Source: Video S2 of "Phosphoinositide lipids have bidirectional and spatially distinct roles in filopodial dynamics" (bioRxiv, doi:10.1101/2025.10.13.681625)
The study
The authors film filopodia on axonal growth cones of Xenopus laevis retinal ganglion cells, grown from embryonic eye explants on laminin. They use acute drug treatments and fluorescent lipid probes to study how phosphoinositide lipids relate to filopodial movement.

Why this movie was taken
It shows one growth cone before and after a low dose (25 nM) of latrunculin B (latB), which hinders addition of actin monomers to filaments. Green is GFP-TAPP1-3xcPH, a probe that binds the lipid PI(3,4)P2; magenta is GAP43-RFP, a plasma membrane marker. Single merged panel, HILO illumination on a TIRF microscope. BDNF was already in the medium, added about 20 min before latB. Frames are 7.5 s apart. The printed clock (min:s) runs from -10:00 to 09:37, with latB added at 0 and marked '+latB'. Scale bar 5 µm. The broad central region is the growth cone and the thin protrusions are filopodia.

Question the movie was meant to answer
Does latB change the distribution or level of the PI(3,4)P2 probe, or the movement of the filopodia, and if so where and when?

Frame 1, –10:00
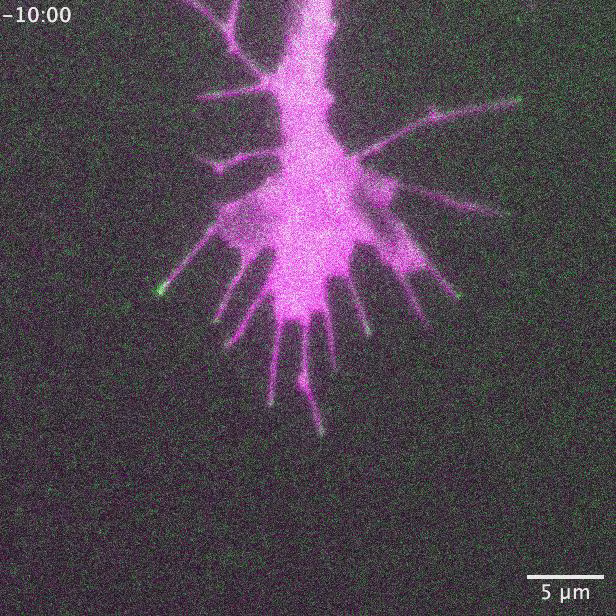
This is the tip of a retinal ganglion cell axon, where the shaft widens into a growth cone that explores laminin with a fan of filopodia. In a filopodium, bundled actin filaments gain monomers at their barbed ends near the tip while retrograde flow carries the bundle rearward, so the balance between the two decides whether it extends, stalls or retracts. PI(3,4)P2, made largely by 5-phosphatases acting on PI(3,4,5)P3 or by class II PI3-kinases, is known from other work to recruit actin regulators such as lamellipodin. Low-dose latB should curb monomer addition without dismantling the network, testing whether tip PI(3,4)P2 depends on actin assembly or lies upstream of it.

Before the drug, but already in BDNF, the growth cone is well spread: more than a dozen filopodia radiate from its front and flanks and from the distal axon, with thin membrane veils between some lateral ones. GAP43 outlines their full length, whereas the TAPP1 probe stands out at certain tips, most strongly on one lateral filopodium and more faintly on several others. PI(3,4)P2 therefore seems concentrated at distal ends, unequally between filopodia, perhaps reflecting different phases of movement. In the thick centre both signals are strong, so local enrichment cannot be judged there. One frame cannot show which filopodia are moving.

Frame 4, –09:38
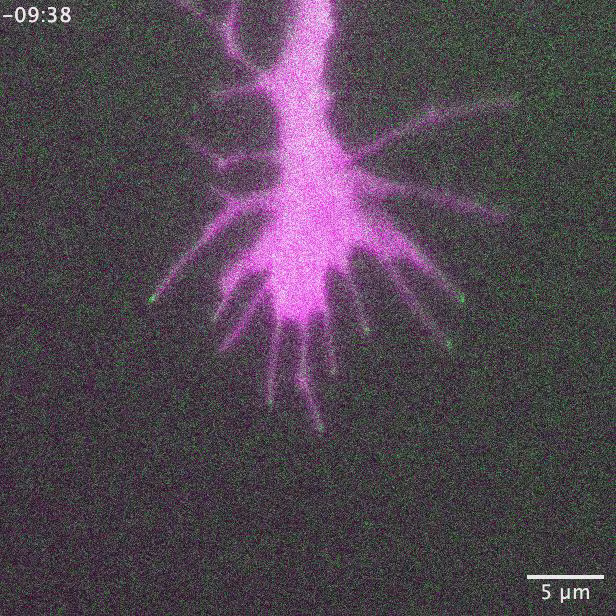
Before any latB, the growth cone is remodelling its edge quickly, withdrawing membrane between filopodia while some of them lengthen. The veil beside the TAPP1-rich lateral filopodium opens and pulls back toward the body within about 15 s, leaving the filopodium as a separate process. Its branched actin sheet was probably dismantled or carried rearward, while the bundled shaft persisted.

That filopodium still advances about 0.8 µm, with TAPP1 strong at its tip throughout. On the opposite flank, the inner of two neighbouring filopodia, with no obvious tip signal at the start, gains about 2 µm, mostly early in the interval, and a distinct TAPP1 spot is visible at its end by –09:45. Its outer neighbour has carried a spot from the start and barely moves. PI(3,4)P2 may therefore accumulate at tips that are polymerising actin, but the spot could also follow extension, and a stalled tip can hold it too. Several front filopodia barely move. GAP43 blurs across the whole cone at –09:38, whereas TAPP1 spots stay as compact as before, so changes in tip PI(3,4)P2 can still be followed through such frames.

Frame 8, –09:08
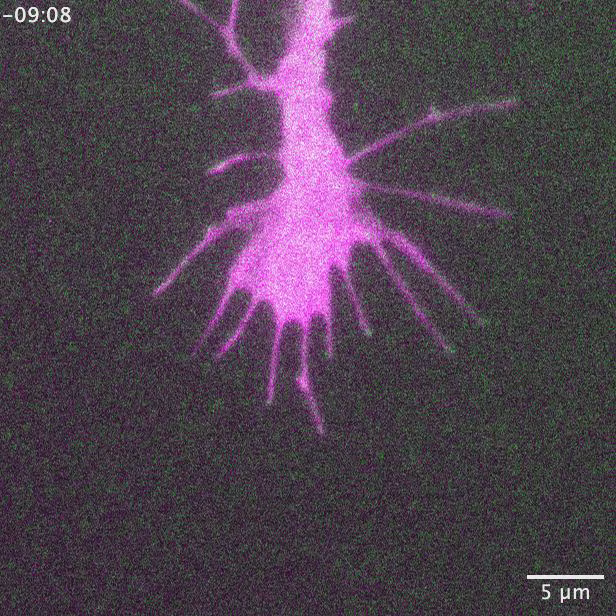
Still before latB, the growth cone advances one side of its leading edge while its filopodia behave independently. At the front, on the side of the originally TAPP1-rich lateral filopodium, the veil fills forward 1–2 µm between filopodia. The filopodium at its border lengthens about 2.5 µm, and TAPP1 at its tip peaks at –09:30, as extension begins, and is faint by –09:15. Branched actin assembly probably pushes the veil while barbed-end growth extends the bundle.

On the opposite flank, the outer filopodium, which has carried a tip spot since –10:00, now advances about 2 µm by –09:15, and its spot halves by –09:23, while it is still growing. Its inner neighbour, which gained a spot during its own recent extension, does the reverse: it draws back nearly 1 µm by –09:23 as its spot fades, then regrows. The lateral filopodium stalls, and its strong spot fades. Tip PI(3,4)P2 is therefore transient. Bright signal may accompany early extension without being needed in proportion throughout, and its loss can go with growth, stall or retraction. The TAPP1 channel keeps its sharpness while GAP43 blurs, so this dimming is probably real. One front filopodium shortens by about 1 µm, so retraction also occurs without drug.

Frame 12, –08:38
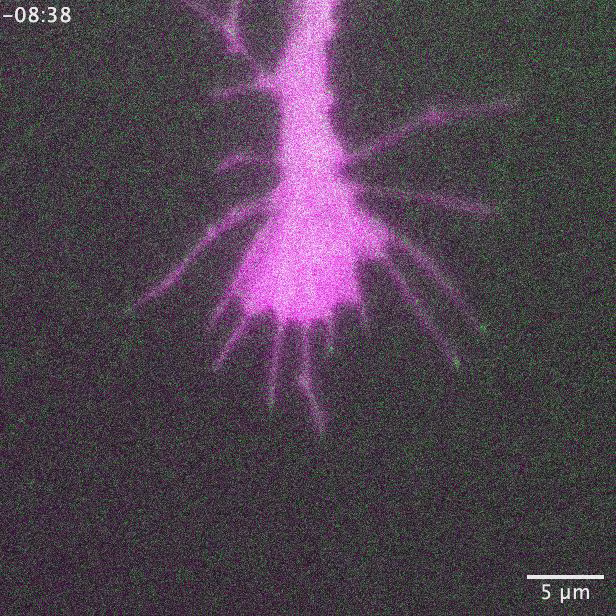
Still before latB, the growth cone is converting spaces between filopodia into lamellar veil. Membrane advances about 2.5 µm along one front-flank filopodium and about 1.5 µm across the opposite front corner, while the middle of the front barely moves. Branched actin probably drives this filling, using existing bundles as guides. That front-flank filopodium loses most of its free length mainly because the veil engulfs its base, since its tip hardly retreats.

Individual filopodia remain independent. The originally TAPP1-rich lateral filopodium stalls until –08:45, then extends about 1.6 µm in one interval, with only faint TAPP1 at its new end. Its neighbour shows a tip spot at –08:53 but then shortens by about 2 µm. TAPP1 spots are clear by –08:38 on two outer filopodia of the other flank, advancing 0.5–1 µm, and on a short front one that is not lengthening. Tip PI(3,4)P2 is therefore not a simple readout of extension: it can be weak on a fast-growing tip, present just before a retraction, and strong on a still one.

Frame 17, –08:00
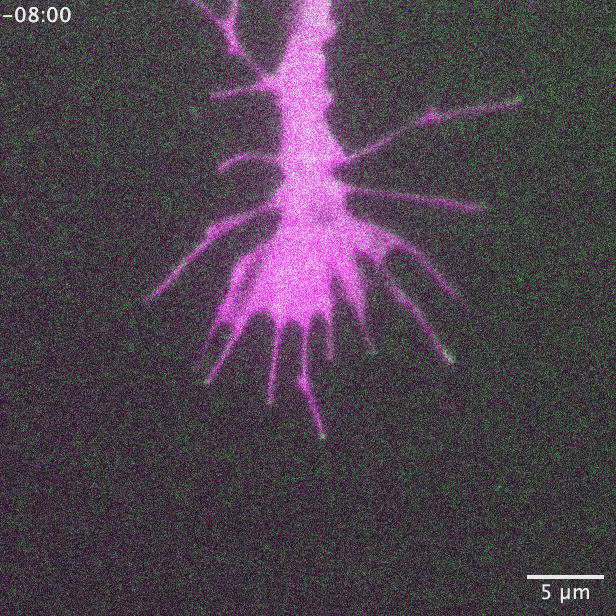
Still before latB, the growth cone is reversing part of its veil growth while its bundles persist. At the front corner that had just filled, the membrane draws back several micrometres into a deep cleft, obvious by –08:00, and the veil on the opposite flank thins. Branched actin assembly has probably fallen behind retrograde flow and disassembly there. The exposed corner filopodium nevertheless lengthens about 1.5 µm, so bundle growth and sheet retreat can coexist.

Two outer filopodia switch to retraction and lose their TAPP1 spots. One, marked at –08:30, has no clear spot by –08:23 and ends about 2.4 µm shorter. On the other flank, a long filopodium keeps its spot until –08:23, then shortens by about 1.5 µm by –08:15, without it. A neighbouring filopodium keeps its spot while barely moving, even in the blurred –08:23 frame, so focus alone is unlikely to explain the losses. Tip PI(3,4)P2 may therefore mark a tip that is not retracting, though the order does not establish cause.

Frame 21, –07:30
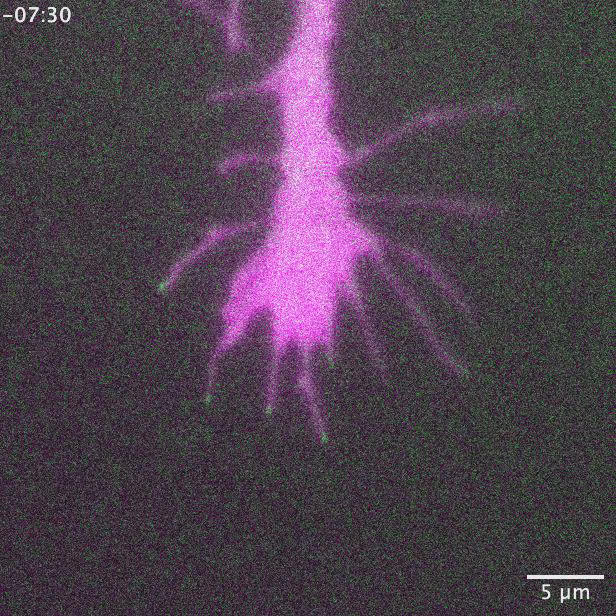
Still before latB, the growth cone shifts its sheet forward at the middle front while giving it up on one flank. The central edge fills about 2 µm forward around filopodia whose tips barely advance, probably by branched actin assembly. On that flank the webs between filopodia shrink back, yet three filopodia there lengthen about 1.2–2 µm, again separating sheet retreat from bundle growth. At the opposite front corner, two neighbouring prongs draw together into one tapering process, perhaps by bundle zippering.

At that corner, TAPP1 brightens at the tip by –07:38, just before about 1 µm of extension. But a long lateral filopodium gains a strong TAPP1 spot by –07:53 and keeps it while shortening by over 1 µm around –07:45, then nearly stalls. This weakens my earlier suggestion that tip PI(3,4)P2 marks non-retracting tips. It may instead precede rescue from retraction, though one case cannot establish that. On the extending flank, the tip that had held TAPP1 longest loses most of it between –07:53 and –07:30 as it finally advances. Only GAP43 blurs at –07:30, so that fading is probably real, and extension there runs on falling PI(3,4)P2.

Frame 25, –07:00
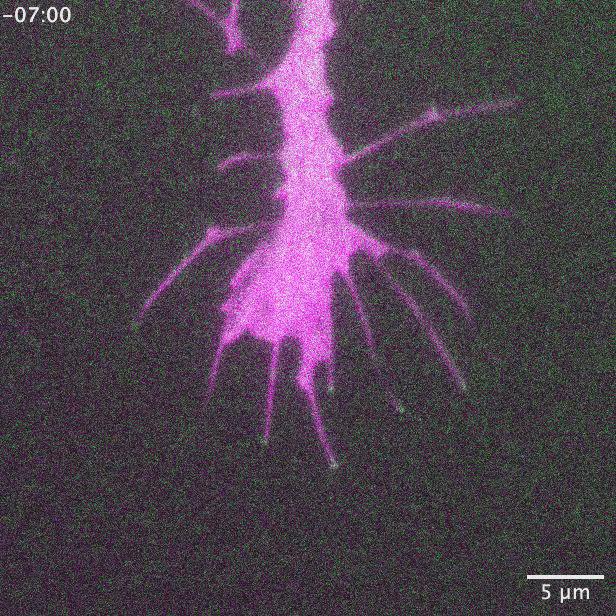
Still before latB, the growth cone is in a phase of broad advance, extending both bundles and veil at the front. The long lateral filopodium that had kept its TAPP1 spot while stalled now grows steadily, about 3 µm in 30 s. Its spot is already weaker by –07:23 and faint afterwards, so PI(3,4)P2 may help prime resumed barbed-end assembly without being needed at high levels to sustain it. This supports the rescue idea, but only in one filopodium.

The adjacent front-corner filopodium argues against a simple rule: TAPP1 peaks sharply at its tip at –07:23 as it gains about 0.9 µm, then fades within 7.5 s, with little net growth afterwards. Two central front filopodia lengthen about 2 µm and end with modest tip spots.

Veil refills the corner cleft by about 1.5 µm and pushes forward centrally, probably through branched actin assembly, while the opposite flank's notch deepens. On that flank the filopodium beside the cleft also lengthens about 2 µm and carries a spot by –07:00. At its outer neighbour, tip TAPP1 climbs back step by step from –07:23. That rise starts while GAP43 is still blurred, so it is probably a real return of PI(3,4)P2.

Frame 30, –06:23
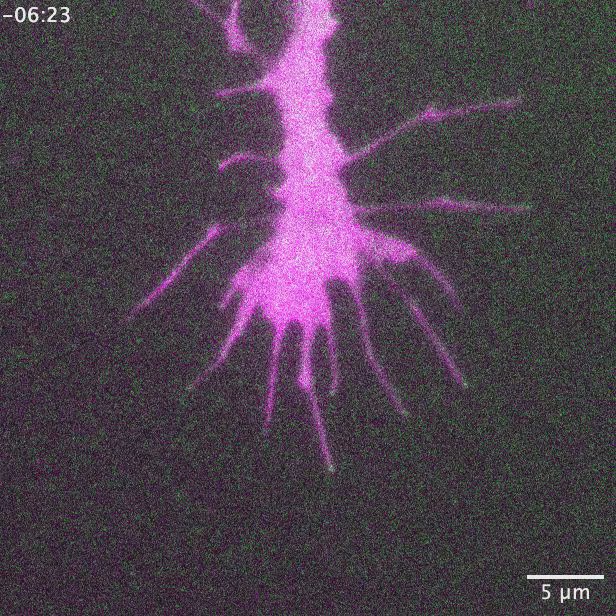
Still before latB, the growth cone is moving its lamella from the front to one flank, again without a matching change in its bundles. Veil between the front filopodia draws back about 1–2.5 µm, exposing their bases while most tips move less than 1 µm. On the flank, membrane fills about 2 µm along an outer filopodium, most clearly after –06:38, while that filopodium's tip retreats after an early advance. Branched actin is probably being lost at the front and assembled on the flank.

The front-corner filopodium has no clear TAPP1 spot at –06:45 but carries one at –06:38, when it has just shortened by about 1 µm. Its tip then shifts about 2 µm outward by –06:23, partly by swinging, so this is only weak support for rescue. A flank filopodium gains about 1.2 µm without a prominent spot, whereas the longest front one barely moves yet loses its spot at –06:53 and shows one again later. Tip PI(3,4)P2 therefore fluctuates without drug, even without net movement.

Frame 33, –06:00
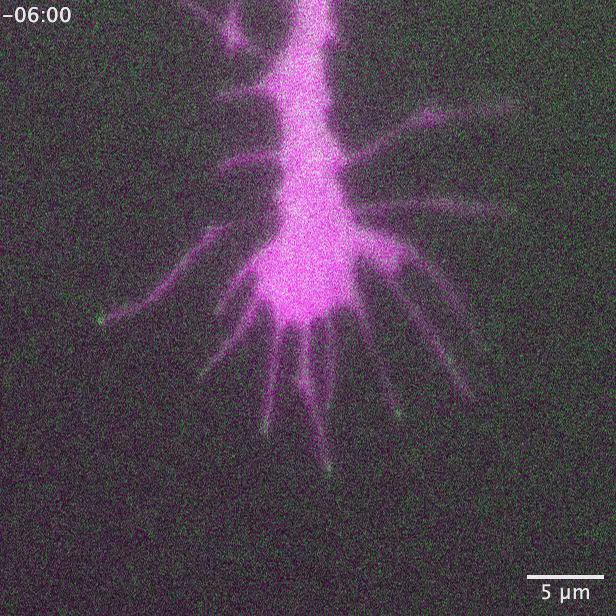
Still before latB, the growth cone fills in part of its front while its filopodia keep switching state independently. Veil advances roughly 2 µm into the cleft beside the front filopodia, probably by branched actin assembly, but a small web on the opposite flank withdraws and leaves a slender filopodium more exposed.

The long lateral filopodium makes a sudden advance of about 2 µm between –06:15 and –06:08, its distal part bending outward. A TAPP1 spot marks the new tip at –06:08 and remains strong at –06:00, although extension has already stalled. Its neighbour at the front corner gains under 1 µm with a spot at –06:15, then shortens about 1.5 µm; the spot is gone by –06:08.

Three almost stationary front tips also carry TAPP1. PI(3,4)P2 may therefore accompany a growth burst and outlast it at stalled tips. On the other flank, the outer filopodium reaches almost 4 µm further at –06:00 than one frame earlier, without a clear TAPP1 spot. A jump that fast probably includes a raised distal end settling onto the laminin as well as actin assembly, so it is poor evidence that growth can do without the lipid.

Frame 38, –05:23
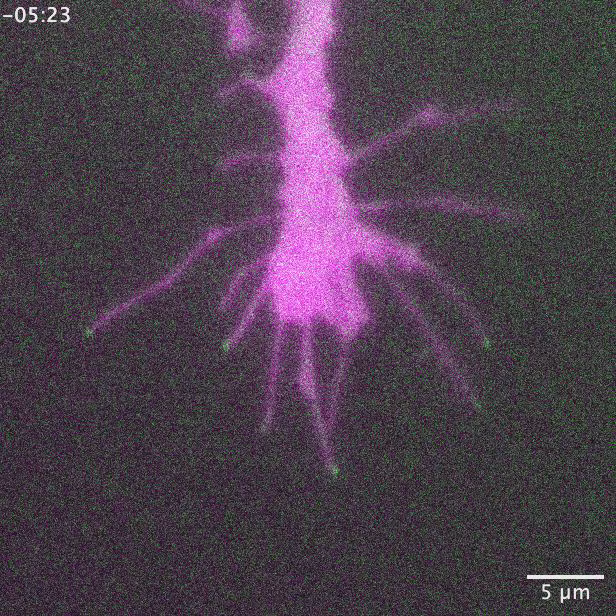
Still before latB, the growth cone gives the clearest example so far of TAPP1 recruitment around a change from retraction to extension. The front-corner filopodium shortens about 3 µm until –05:30, when a strong TAPP1 spot is present at its tip, then regains about 0.5 µm by –05:23. That spot was absent in the sharp –05:53 frame and emerges in blurrier ones, so PI(3,4)P2 enrichment is probably real and could help restart barbed-end assembly, though the regrowth is small.

The relation remains loose. The long lateral filopodium gains about 1.2 µm by –05:38, then stalls with its spot intact. An outer flank tip gains a spot while almost stationary, while its inner neighbour advances under 1 µm without one.

One front filopodium with a tip spot disappears between –05:38 and –05:23, leaving only an isolated dot at –05:30; it may have lifted from the laminin or collapsed rapidly. Veil pushes out nearby while the opposite front corner narrows, consistent with local redistribution of branched actin assembly.

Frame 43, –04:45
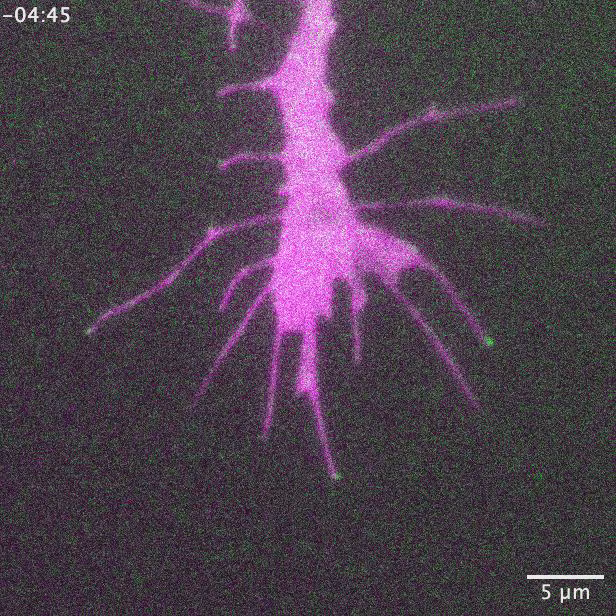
Still before latB, the growth cone strengthens the rescue case: the front-corner filopodium that had just stopped retracting now grows more than 4 µm, fairly steadily. TAPP1, strong at its tip at –05:23, drops sharply by –05:15, returns as a moderate spot from –05:08 to –04:53 while the tip is still advancing, and is gone by –04:45. PI(3,4)P2 may therefore help assemble a growth-competent tip and be renewed in pulses as barbed-end polymerisation continues, at a level below the initial peak.

On the other front corner, a filopodium shortens about 4 µm without a clear tip spot, swinging toward the flank. Its supporting veil collapses alongside it, opening a deep cleft by –05:00, so here bundle and sheet retreat together, probably because retrograde flow and disassembly exceed assembly in both. Veil broadens meanwhile between the adjacent flank filopodia.

The spot is not sufficient for growth: an outer flank tip stays almost stationary yet carries strong TAPP1 at –04:45, while a more proximal filopodium gains about 1 µm without a prominent spot.

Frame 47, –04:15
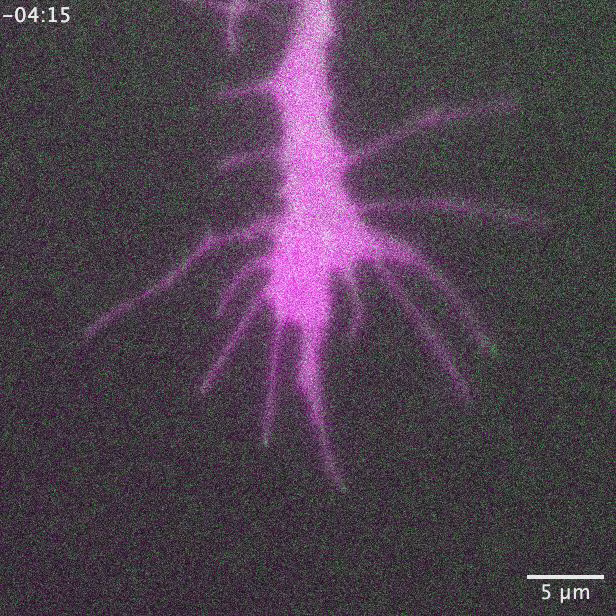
Still before latB, the growth cone withdraws its flank veil, reversing its recent broadening, while its filopodia mostly make small, independent adjustments. The sheet between the two outer flank filopodia draws back about 1.5–2 µm, leaving their bases more exposed. Branched actin there is probably lost to disassembly and retrograde flow faster than it is rebuilt. The short filopodium beside the cleft keeps retracting, by about 2 µm up to –04:23.

The front-corner filopodium that had just regrown now shortens about 1.2 µm by –04:30, then stalls, so any rescue there was temporary. At the longest front filopodium, TAPP1 marks a nearly still tip through –04:30 and is gone in the sharp –04:23 frame, just before about 0.7 µm of growth. The long lateral tip also loses its faint spot by –04:23, having gained about 1 µm. Both fit PI(3,4)P2 falling around growth onset. The outer flank tip again departs from this, keeping its spot while it advances only about 0.5 µm and stalls.

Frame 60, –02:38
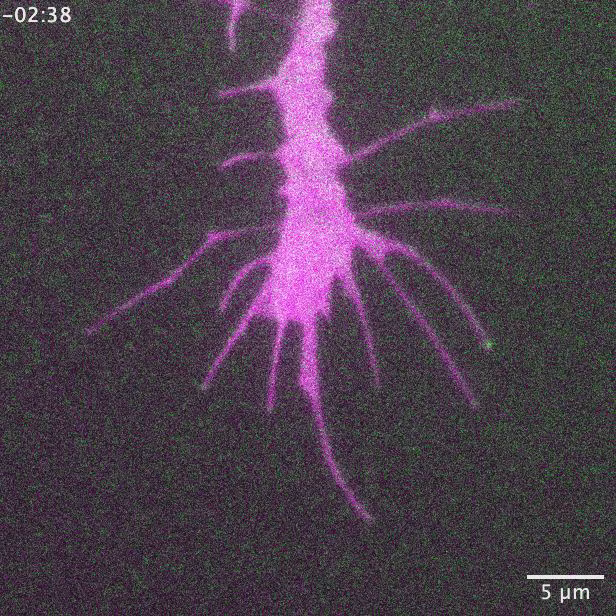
Still before latB, the growth cone offers its clearest example so far of PI(3,4)P2 accompanying extension. The longest front filopodium grows in two bouts, each with TAPP1. It gains nearly 2 µm by –03:38, with a strong spot from –04:00. It then pauses from –03:30 to –03:15 while the spot falls away, flickering back weakly at –03:23. It advances or swings about 1 µm more by –02:53 as a strong spot returns. The spot outlasts growth to –02:45 and is gone by –02:38, with the tip stalled. So here tip PI(3,4)P2 spans growth and dips in the pause, instead of falling at growth onset, as I suggested last time.

Yet the short filopodium beside the cleft, previously retracting, regrows over 3 µm without a prominent TAPP1 spot. Rescue can therefore proceed without detectable enrichment, perhaps through other barbed-end factors, while the outer flank tip keeps a strong spot and barely moves.

A middle front filopodium shortens about 2 µm by –03:08, then stalls, and a flank one loses over 1 µm soon afterwards, again without drug. Between the outer flank filopodia, veil spreads until about –03:08 and then withdraws, probably reflecting brief branched actin assembly.

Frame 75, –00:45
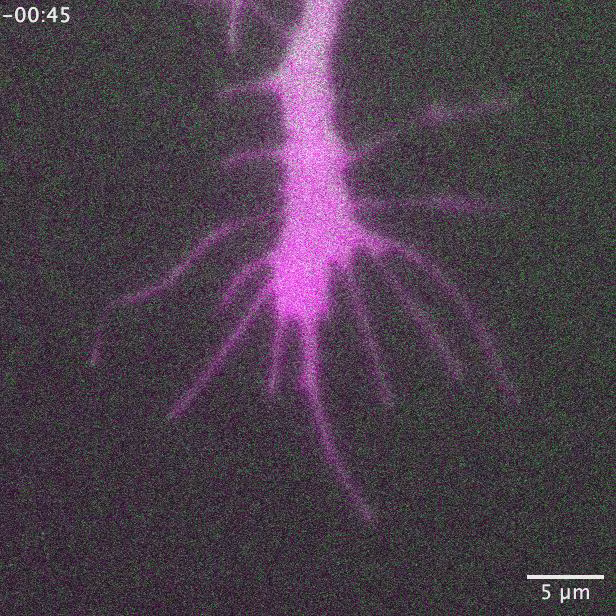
Still before latB, the growth cone sheds lamella at its front corners and narrows while its filopodia keep switching state independently. Branched actin assembly has probably fallen behind disassembly and retrograde flow there. TAPP1 spots are thinning out too: apart from brief ones near –02:23, only two tips still show clear enrichment, where most did earlier.

The outer flank filopodium, long stalled with strong TAPP1 at its tip, finally advances almost 4 µm by –01:38, partly by swinging. Its spot fades during the advance, then is clear again from about –01:23 as the tip stalls, so PI(3,4)P2 may prime growth, though after a long and variable delay. Its inner neighbour, without a clear spot, stalls until –01:45 and then retracts about 2 µm.

The longest front filopodium stays nearly still, yet TAPP1 is back by –02:30 and stays strong until about –01:30 before weakening, so enrichment can persist for a minute without growth. A front-corner filopodium lengthens, withdraws and regrows by about 2.5 µm each time, without a lasting spot. The long lateral filopodium starts to grow a sharply turned end, also without a prominent spot. Such reversals are the baseline for judging latB. Both remaining spots drop out together at –00:45, a single frame that is unreliable.

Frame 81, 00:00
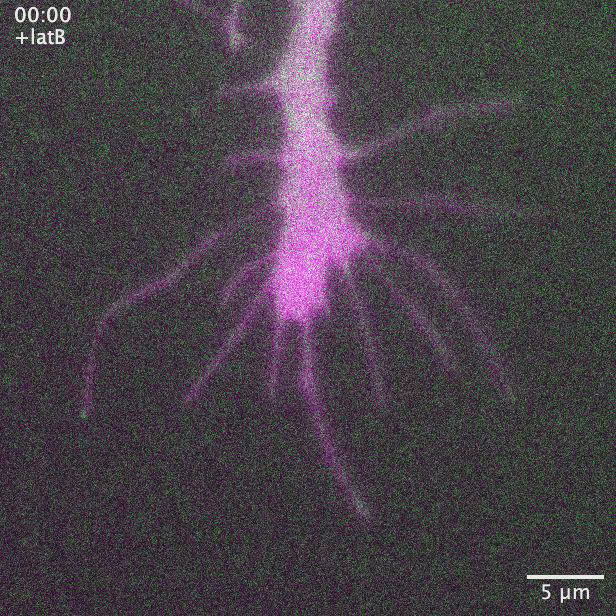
The growth cone reaches the moment of latB addition while still remodelling on its own, so almost everything in this interval remains baseline. The long, bent flank filopodium lengthens about 3 µm: it grows until about –00:23, slows, then advances again by 00:00, when a distinct TAPP1 spot stands at its tip despite poor focus. PI(3,4)P2 enrichment there accompanies renewed extension, but its onset cannot be ordered against the growth.

The longest front filopodium barely moves yet shows clear tip TAPP1 at –00:38 and –00:30, again separating enrichment from net growth. A neighbouring front-corner filopodium shortens about 1.4 µm, mostly in the last interval, without a prominent spot. On the opposite flank, the web at the filopodial bases draws back about 1–2 µm, mainly before latB, probably through branched actin loss.

At 00:00 the cone and axon shift toward TAPP1 relative to GAP43, but this coincides with defocus and drug addition, so it is not evidence of a lipid response.

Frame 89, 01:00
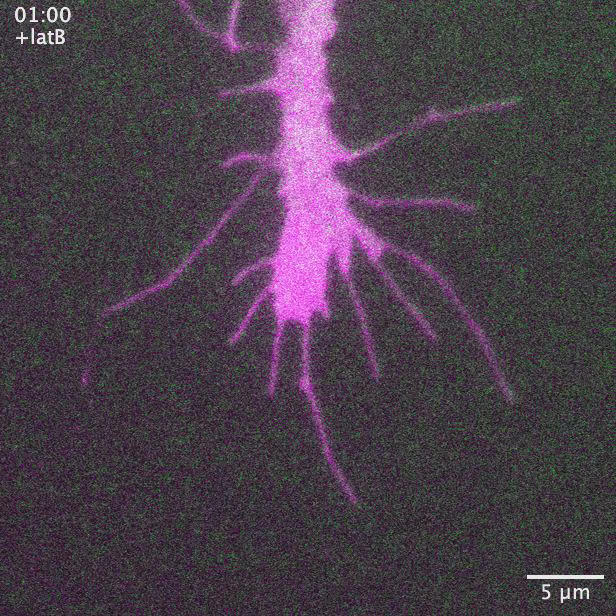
In the first minute of latB, the growth cone's filopodia tip toward retraction: six shorten, several others hold, and none clearly gains length overall. The straight flank filopodium loses more than 4 µm, mostly by 00:22, and a front-corner one loses about as much by then before stalling. Two on the opposite front corner shorten about 2–2.5 µm and the longest about 1.3 µm, largely after 00:37. The long, bent filopodium comes apart in appearance: membrane is lost just beyond its elbow from 00:15, leaving a separate tip piece that first moves out under 1 µm, then back nearly 3 µm. That stretch has probably thinned or lifted from the laminin. From about 00:30 its base also slides 2–3 µm back along the axon, toward a short flank filopodium. Reduced monomer addition probably lets retrograde flow outpace barbed-end growth, but similar single retractions occurred before the drug, so only their coincidence is suggestive.

Tip TAPP1, already down to one or two tips, is last clear on the longest one at 00:22–00:30 and no tip shows it by 00:53. The axon keeps its TAPP1, so PI(3,4)P2 enrichment is probably lost selectively from tips, while they are still moving. The cone's brief TAPP1-rich balance until 00:45 may be optical. A small web forms between two shortening bundles' neighbouring bases.

